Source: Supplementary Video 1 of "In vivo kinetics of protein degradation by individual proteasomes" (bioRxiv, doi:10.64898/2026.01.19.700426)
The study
The authors build a live-cell, single-molecule imaging method to follow how individual proteasomes process individual substrate proteins. Human U2OS cells make very long repeat proteins (SERPs) from circular RNAs. Each SERP carries many SunTag epitopes, bound by an antibody fragment fused to the green fluorescent protein mStayGold, and is tethered to the plasma membrane through an ALFA-tag nanobody, so one SERP appears as one diffraction-limited spot.

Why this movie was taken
It is a representative example of the basic assay. The circular RNA contains a let-7a microRNA site; its cleavage stalls the ribosome and triggers ribosome quality control, which marks the SERP at its C-terminus as a proteasome substrate. No inhibitor is mentioned. Three individual SERPs are shown, apparently as three crops side by side. Colour is intensity (dark purple low, yellow high); spot brightness reports the amount of SunTag-labelled protein present. Spinning-disc confocal, one frame per 60 s, 26 frames; no clock is visible in the frames seen. Scale bar 1 µm.

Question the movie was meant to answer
How does the fluorescence of each single SERP spot behave over time, and do the three spots behave alike?

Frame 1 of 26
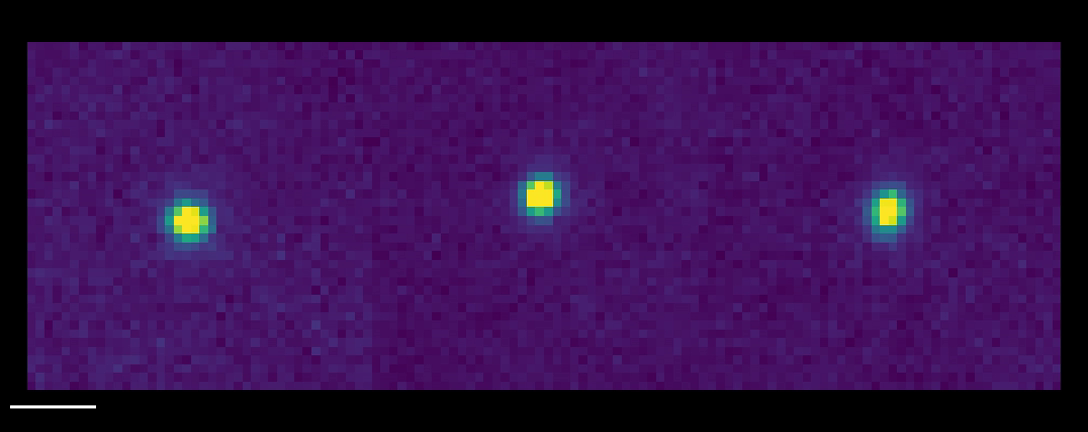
Each spot is a single, very long SERP protein held at the plasma membrane of a human cell by its ALFA-tag nanobody, and all three still carry a large load of SunTag epitopes. A ribosome circling the circular RNA builds the repeats, and antibody fragments fused to mStayGold coat them. Cutting of the RNA at the let-7a site strands that ribosome on a broken message. From other work, quality-control factors then split the ribosome and mark the nascent chain with ubiquitin, and in some cases with a C-terminal tail. A 26S proteasome can grip the chain's C-terminal end, and its ATPase motor unfolds and threads it into the proteolytic chamber, probably stripping off the antibody fragments on the way.

The movie therefore tests how one proteasome consumes one substrate. Steady threading should dim a spot gradually, a stalled proteasome should leave a plateau, and cutting or loss of the tether should remove signal abruptly.

For now the three SERPs look similarly intact, each compact, diffraction-limited and well above background. Their centres reach the top of the display scale, so differences in length or small early losses could be hidden. One frame cannot show whether a ribosome remains attached or a proteasome has engaged.

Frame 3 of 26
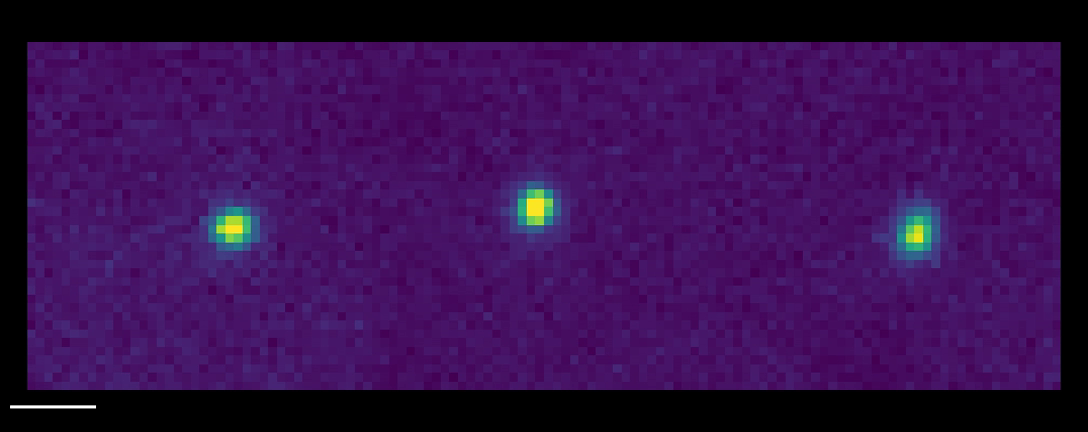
The left-hand and right-hand SERPs have begun to lose SunTag-labelled protein, bit by bit rather than in one cut, and the middle one has probably begun too. Over two minutes the left-hand spot loses roughly a sixth to a fifth of its total light, the right-hand one about an eighth, and the middle one less than a tenth, which is close to the flicker of a single measurement. The right-hand core looks the most faded, but part of that is the same light spread over a slightly wider spot. This fits proteasomes already threading the chains, with the antibody fragments probably released as their epitopes are pulled in. The differences could come from when each proteasome engaged or how fast it works, but they are too small to rank yet.

Bleaching or a small focus change could also dim the spots. Neither is excluded yet, although the unequal losses argue weakly against bleaching alone.

Each SERP remains one compact spot while shifting by about 0.15 to 0.5 µm, as expected if the tether drifts with the membrane. No large fragment visibly separates, so the remaining chain appears to stay together on its anchor.

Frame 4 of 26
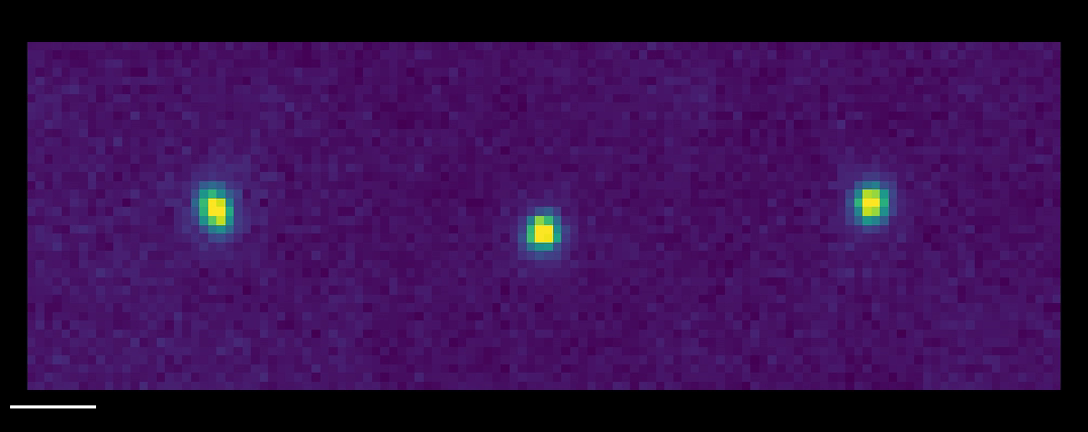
The middle SERP now loses SunTag-labelled protein most clearly, giving up nearly a fifth of its light in this minute, as expected if a proteasome has a firm hold and is threading the chain. The right-hand SERP loses little, about 6 to 8%, and the left-hand one holds steady. The right-hand core looks brighter only because the spot has become more compact; its total light has not risen, so this chain is not regaining epitopes. In the left-hand and right-hand SERPs, threading may be too slow to see in one minute, or may have paused.

The losses so far fall in different minutes for different chains, which fits independent proteasomes better than bleaching, although focus could still add to single-minute changes.

The right-hand SERP shifts by about 0.6 µm and the others by about 0.3 µm. Freely diffusing membrane proteins in other cells usually travel several micrometres in a minute, so something probably holds these chains back, such as several tether contacts or the bulk of the antibody-coated chain. Each SERP moves while staying one bright spot, so the anchors still hold.

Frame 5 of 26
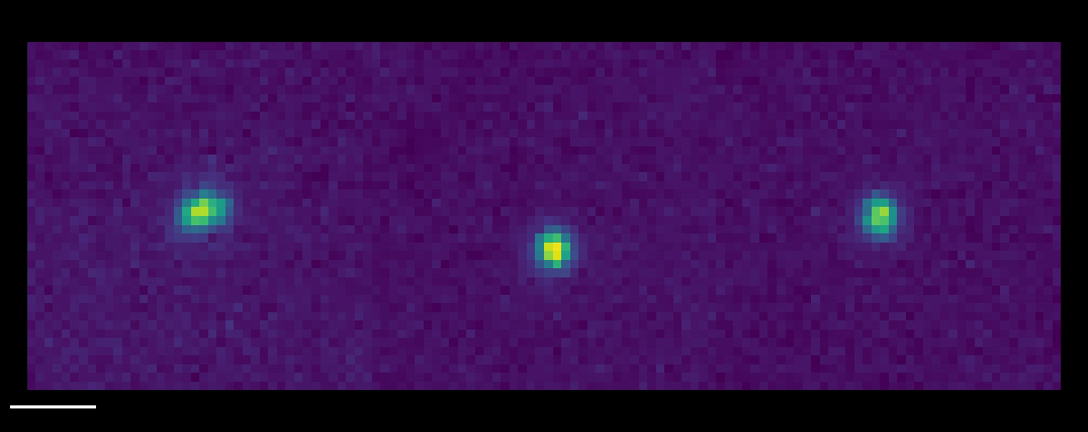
The right-hand SERP now has clearly less SunTag-labelled protein, losing nearly a fifth of its light in this minute, as expected if a proteasome is taking in the chain gradually. The left-hand and middle SERPs lose only about 5%, no more than single-minute flicker. No centre is as fully saturated as a minute ago, and the right-hand spot dims without much spreading. The middle and left-hand spots are slightly broader, so part of their drop in peak is the same light shared over more pixels.

Purified yeast proteasomes can thread an unobstructed chain at about 30 residues per second and are slowed by folded domains (PMC9788759), so a chain of many thousands of residues should take many minutes, and a small loss per minute is plausible. Bleaching should dim the three alike, so it does not explain why the right-hand one loses so much more in this minute.

The left-hand spot is elongated, and along a different direction from a minute ago, probably because the tethered SERP moved during the exposure; a partly extended chain is possible, but no separate fragment appears. Each SERP shifts only about 0.2 µm, so their tethers still hold.

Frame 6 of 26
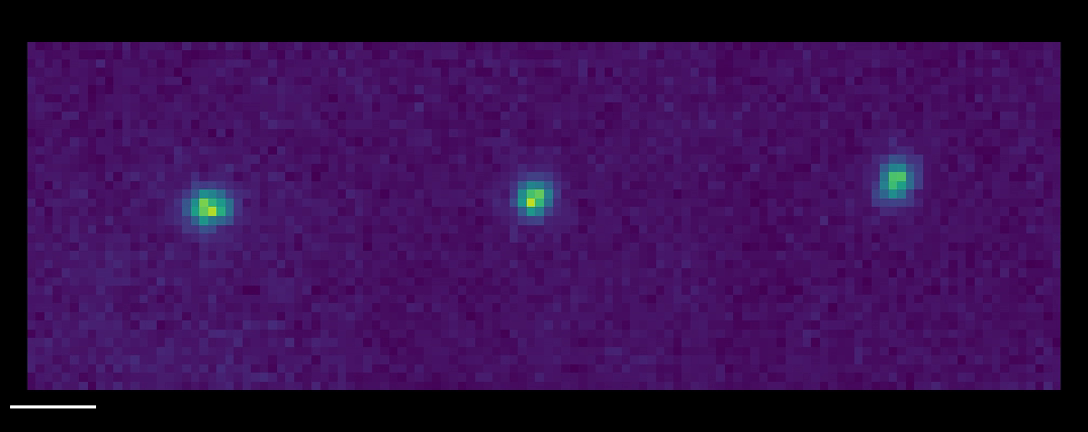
All three SERPs lose SunTag-labelled protein in this minute: the left-hand and middle ones each give up about a fifth of their light and the right-hand one about a sixth. The spots do not widen, so the light has gone rather than spread, as expected if proteasomes are drawing in very long substrates a little at a time. Each chain still keeps a little over half of the label it had at the start.

The three drops are similar in size and fall in the same minute. Separate proteasomes at similar speeds could produce that, but a small shared focus change could also have enlarged the drop, so this minute alone does not show how fast any one chain is being consumed.

The left-hand spot is still somewhat elongated, while the other two are nearly round. A brief movement during the exposure remains the simplest reading, since the elongation has changed direction over recent minutes, but a loosely extended chain is not excluded. The middle SERP shifts about 0.6 µm and the right-hand one about 0.5 µm, while the left-hand one barely moves. All three remain single spots, so the tethers still hold while the chains are, probably, being shortened.

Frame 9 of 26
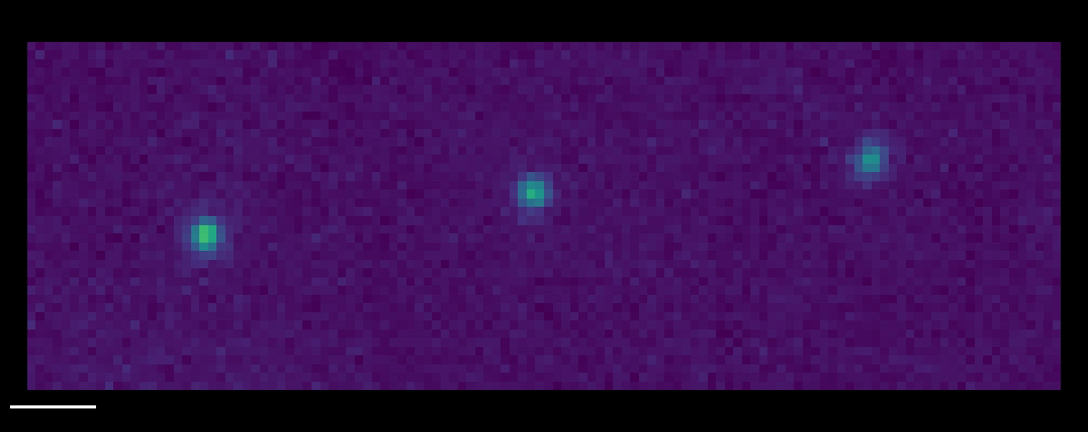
Proteasomes are probably now well into all three chains. Each SERP loses about 40% of its remaining SunTag-labelled protein over these three minutes, far more than one minute's flicker could explain, and the light has gone rather than spread, because the spots stay compact or become smaller. The left-hand and middle SERPs lose less in the first minute and more in the next two, while the right-hand one falls by a similar amount in every minute. The slower minute could be uneven threading, but focus and noise could mimic it.

The three chains now carry similar shares of their starting label: about 38% in the left-hand SERP, 33% in the middle one and 31% in the right-hand one. The amount lost per minute is also similar, as expected if separate proteasomes work at broadly the same speed. Bleaching could add to a shared loss, but in the authors' companion movie of the same SERP and reporter, also at one frame a minute, a chain left after incomplete degradation loses only about 1% of its light per minute.

No chain vanishes or visibly sheds a fragment, and each still wanders only a few tenths of a micrometre per minute. This argues against cutting or tether loss and fits gradual shortening from the free end.

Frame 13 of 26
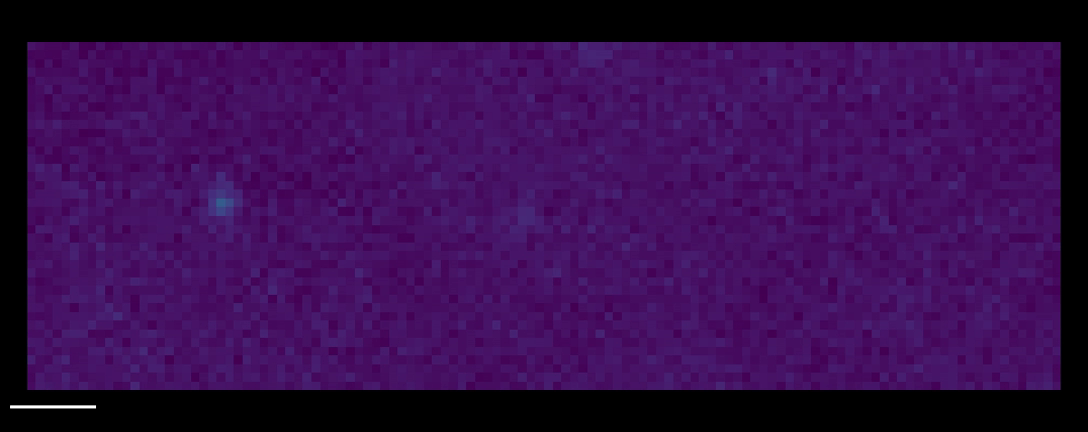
Proteasomes have now probably consumed nearly all of the right-hand and middle SERPs and about nine-tenths of the left-hand one. Over these four minutes the right-hand chain fades steadily for three minutes and then can no longer be told from background. The middle one drops most sharply in the second minute and ends as a barely detectable smear with a few per cent of its starting label. The left-hand one is the least even: it drops, nearly holds for about two minutes, then loses half of what remains, yet stays a faint, compact spot.

Seen from the start, each chain has lost label at a nearly constant rate, about 7 to 9% of its starting amount per minute, instead of slowing as less remains. A straight line follows each decline much better than an exponential, so simple bleaching is a poor explanation. A constant rate is what one proteasome threading one chain should give. The left-hand chain, which began slightly brighter and loses label slightly more slowly, lasts longest.

The right-hand SERP still held about a tenth of its label a minute before it vanished, so its last step is larger than the ones just before it but no larger than some earlier losses. That could be final threading, but loss of a short remnant from its tether would look the same.

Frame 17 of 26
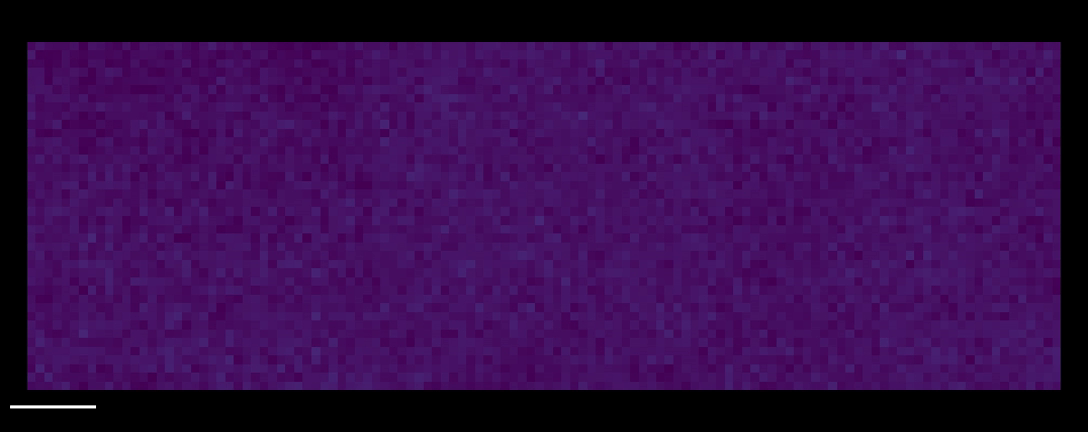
Proteasomes have now probably finished all three SERPs, or at least every part that carries enough SunTag label to see. The left-hand chain, the last clear one, loses about a third of its remaining light in the first minute while staying a single spot and shifting about 0.3 µm, so it is still tethered as it shortens. A minute later a faint trace with about 4% of the starting label is left near the same place, and then nothing.

The middle SERP probably leaves a very faint remnant, about 3% of its starting label, which stays within a few tenths of a micrometre of the same place for about three minutes before it too is lost. It is close to the noise, so the delay is only a hint. A proteasome that lingered on or briefly let go of the last stretch could produce it, and so could slower threading near the tether.

The right-hand SERP never returns over these four minutes, so a brief loss of focus or blur cannot explain its disappearance. The left-hand chain's dimming before it vanished fits threading to the end, though tether loss of a short final remnant remains possible. The SERPs therefore behave alike, losing nearly all their label over roughly 12 to 15 minutes with no plateau at a substantial level. An unlabelled stub on the tether, or a proteasome still holding one, would be invisible here.

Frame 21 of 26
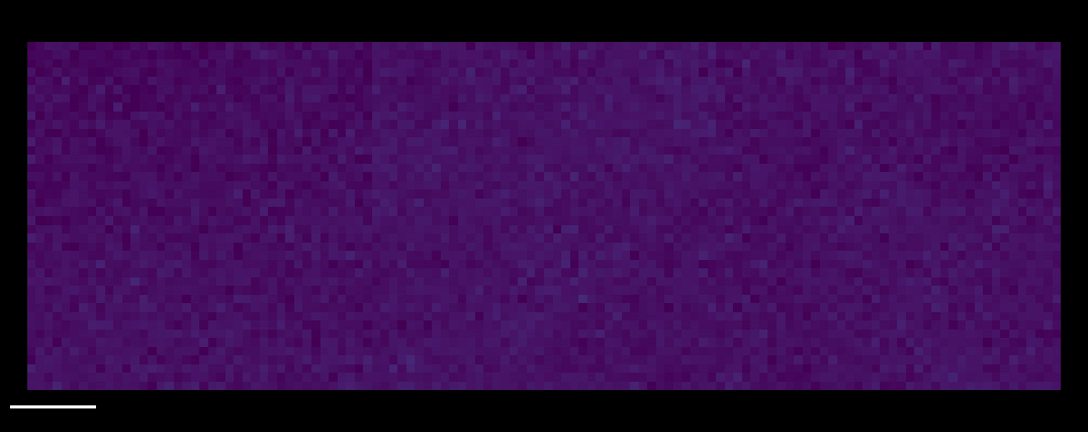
None of the three SERPs regains any SunTag label over these four minutes, so the losses look permanent, as expected once proteasomes have degraded the labelled chains. The membrane around each former tether site shows only scattered single-pixel noise that changes every minute, with no compact spot lasting from one frame to the next.

The left-hand chain and the middle one's faint remnant, the last to disappear, have now been missing for four to five minutes, which makes a brief loss of focus or blur unlikely for them too. If much labelled chain had remained on the anchor, free antibody fragments should have kept it visible. Fragments stripped off during threading would probably spread through the cell and be too dilute to see here.

The empty crops cannot show whether the proteasomes have let go, whether a short unlabelled stub stays on the nanobody, or whether a small last remnant simply drifted out of view.

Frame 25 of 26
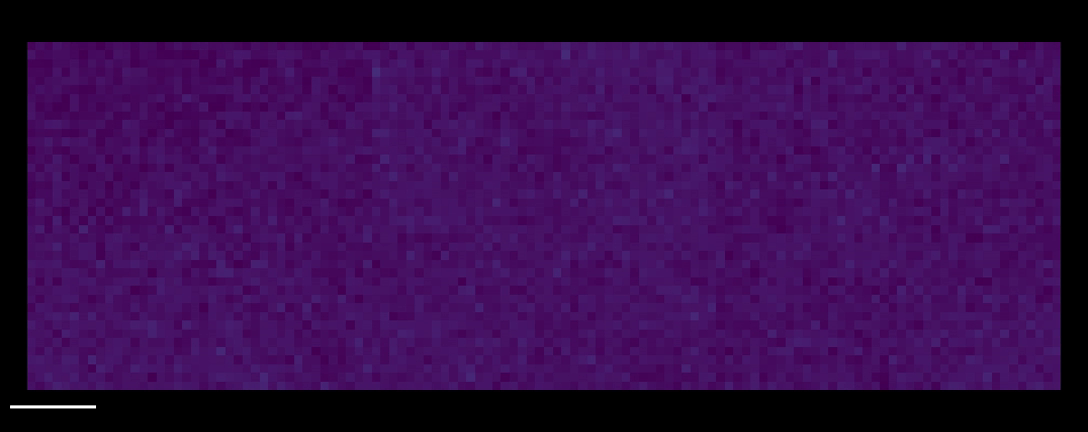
The three SERPs stay gone, and no labelled chain comes back or lastingly arrives at the membrane over these four minutes. Each crop holds only background noise, and no compact spot lasts from one frame to the next. The right-hand chain has now been missing for about twelve minutes, the left-hand one for about nine and the middle one's last trace for about eight, so the endpoint is stable for all three. That is expected if the labelled repeats were destroyed and the cut RNA can no longer supply replacements.

The three chains therefore behave alike: gradual fading to background at a nearly constant rate, most simply explained by proteasomes threading each to its end. The movie does not show the proteasomes themselves, so one per chain is an inference; a second, engaged at an internal site, would also speed the fading. The authors report that the proteasome inhibitors MG132 and marizomib abolish such decays, and in their companion movie a partly degraded SERP stays visible on the membrane for more than half an hour. Both make bleaching or steady loss of the antibody label unlikely causes here.

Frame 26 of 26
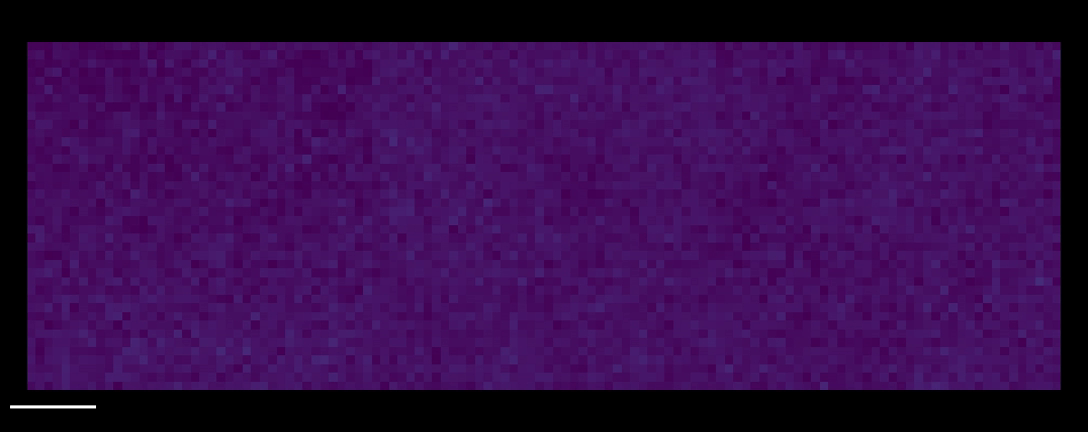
The system does not visibly change in this last minute: none of the three SERPs regains SunTag label, and the membrane where each was tethered shows only single-pixel noise that reshuffles between frames. The labelled chains therefore stay lost to the end of the movie, as expected if proteasomes have cut them into peptides that cannot be rebuilt.

One more empty minute adds little about mechanism. The evidence for gradual threading still comes from the earlier fading, when each SERP dimmed in place over many minutes and remained a single spot. How quickly a proteasome lets go, or whether it can start on another substrate, cannot be read here, because neither the proteasome nor any unlabelled stub on the nanobody carries a signal.

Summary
Each spot is one very long SERP on the plasma membrane, and its brightness reports how much SunTag-labelled chain remains. From the background, cutting of the circular RNA stalls the ribosome, and quality control marks the chain's C-terminus for the proteasome. Known proteasome mechanism predicts that the ATPase motor then threads the chain into the proteolytic chamber, probably shedding the antibody fragments as it goes.

At 0 min all three SERPs are heavily labelled and saturate the display. By 4 min they keep about 66 to 78% of their label and no centre is saturated; by 8 min they keep about 31 to 38%. Label is lost at a nearly constant rate, about 7 to 9% of the starting amount per minute, and each SERP stays a single compact spot, so the remaining chain probably stays on its tether as it shortens. The right-hand SERP is lost by about 12 min and the left-hand one by about 15 min. The middle one is reduced to a few per cent by 12 min, and a probable trace lasts until about 15 min. None returns by 25 min. The proteasomes themselves are never seen.

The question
The three SERPs behave alike: each dims gradually over roughly 12 to 15 minutes, at similar speed, reaches background and stays there. Frames 1, 5 and 9 show the shared decline, frames 13 and 17 the disappearances, and frames 21 and 26 the stable endpoint. They differ modestly in timing, and none shows a plateau at a substantial level or an abrupt loss of most of its label.

The movie answers the descriptive question clearly for these three examples and supports processive degradation. A straight line fits each decline better than an exponential, which argues against simple bleaching. In the authors' companion movie, under the same interval and reporter, one SERP stops at roughly a sixth of its label and then loses only about 1% per minute for over half an hour. The authors also report that MG132 and marizomib abolish the decays. Early saturation still makes starting lengths approximate, and three chosen examples cannot show how variable the population is; the companion movie shows that some SERPs do not finish.

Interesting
First, each SERP moves only tenths of a micrometre per minute, and the middle one is back near its starting place at 5 min after lying about 0.6 µm away at 4 min. The anchor may be confined by the cortex or by several tether contacts. Confidence is moderate, since crop alignment is unknown. Faster tracking with fewer nanobodies or depolymerised actin would test this.

Second, the left-hand and right-hand SERPs make larger moves in their last three visible minutes (about 0.4 and 0.6 µm per minute, against 0.2 to 0.3 before), but the middle one does not. If the chain's bulk caused drag, shorter chains should move more; yet the stable short remnant in the companion movie moves no faster than it did when full length. Confidence that length sets mobility is low. Diffusion could be compared across SERP lengths, with the proteasome labelled in a second channel.

Third, loss departs from a constant rate by about 3 to 4% of the starting label per measurement, with an almost steady stretch in the left-hand SERP at 9 to 11 min. Proteasomes might pause, slip or be joined by a second one. Confidence is low, because focus and noise could mimic pauses, and all three lose more than average in the same minute, between 4 and 5 min. Faster, unsaturated imaging beside a stable membrane reference would test it.

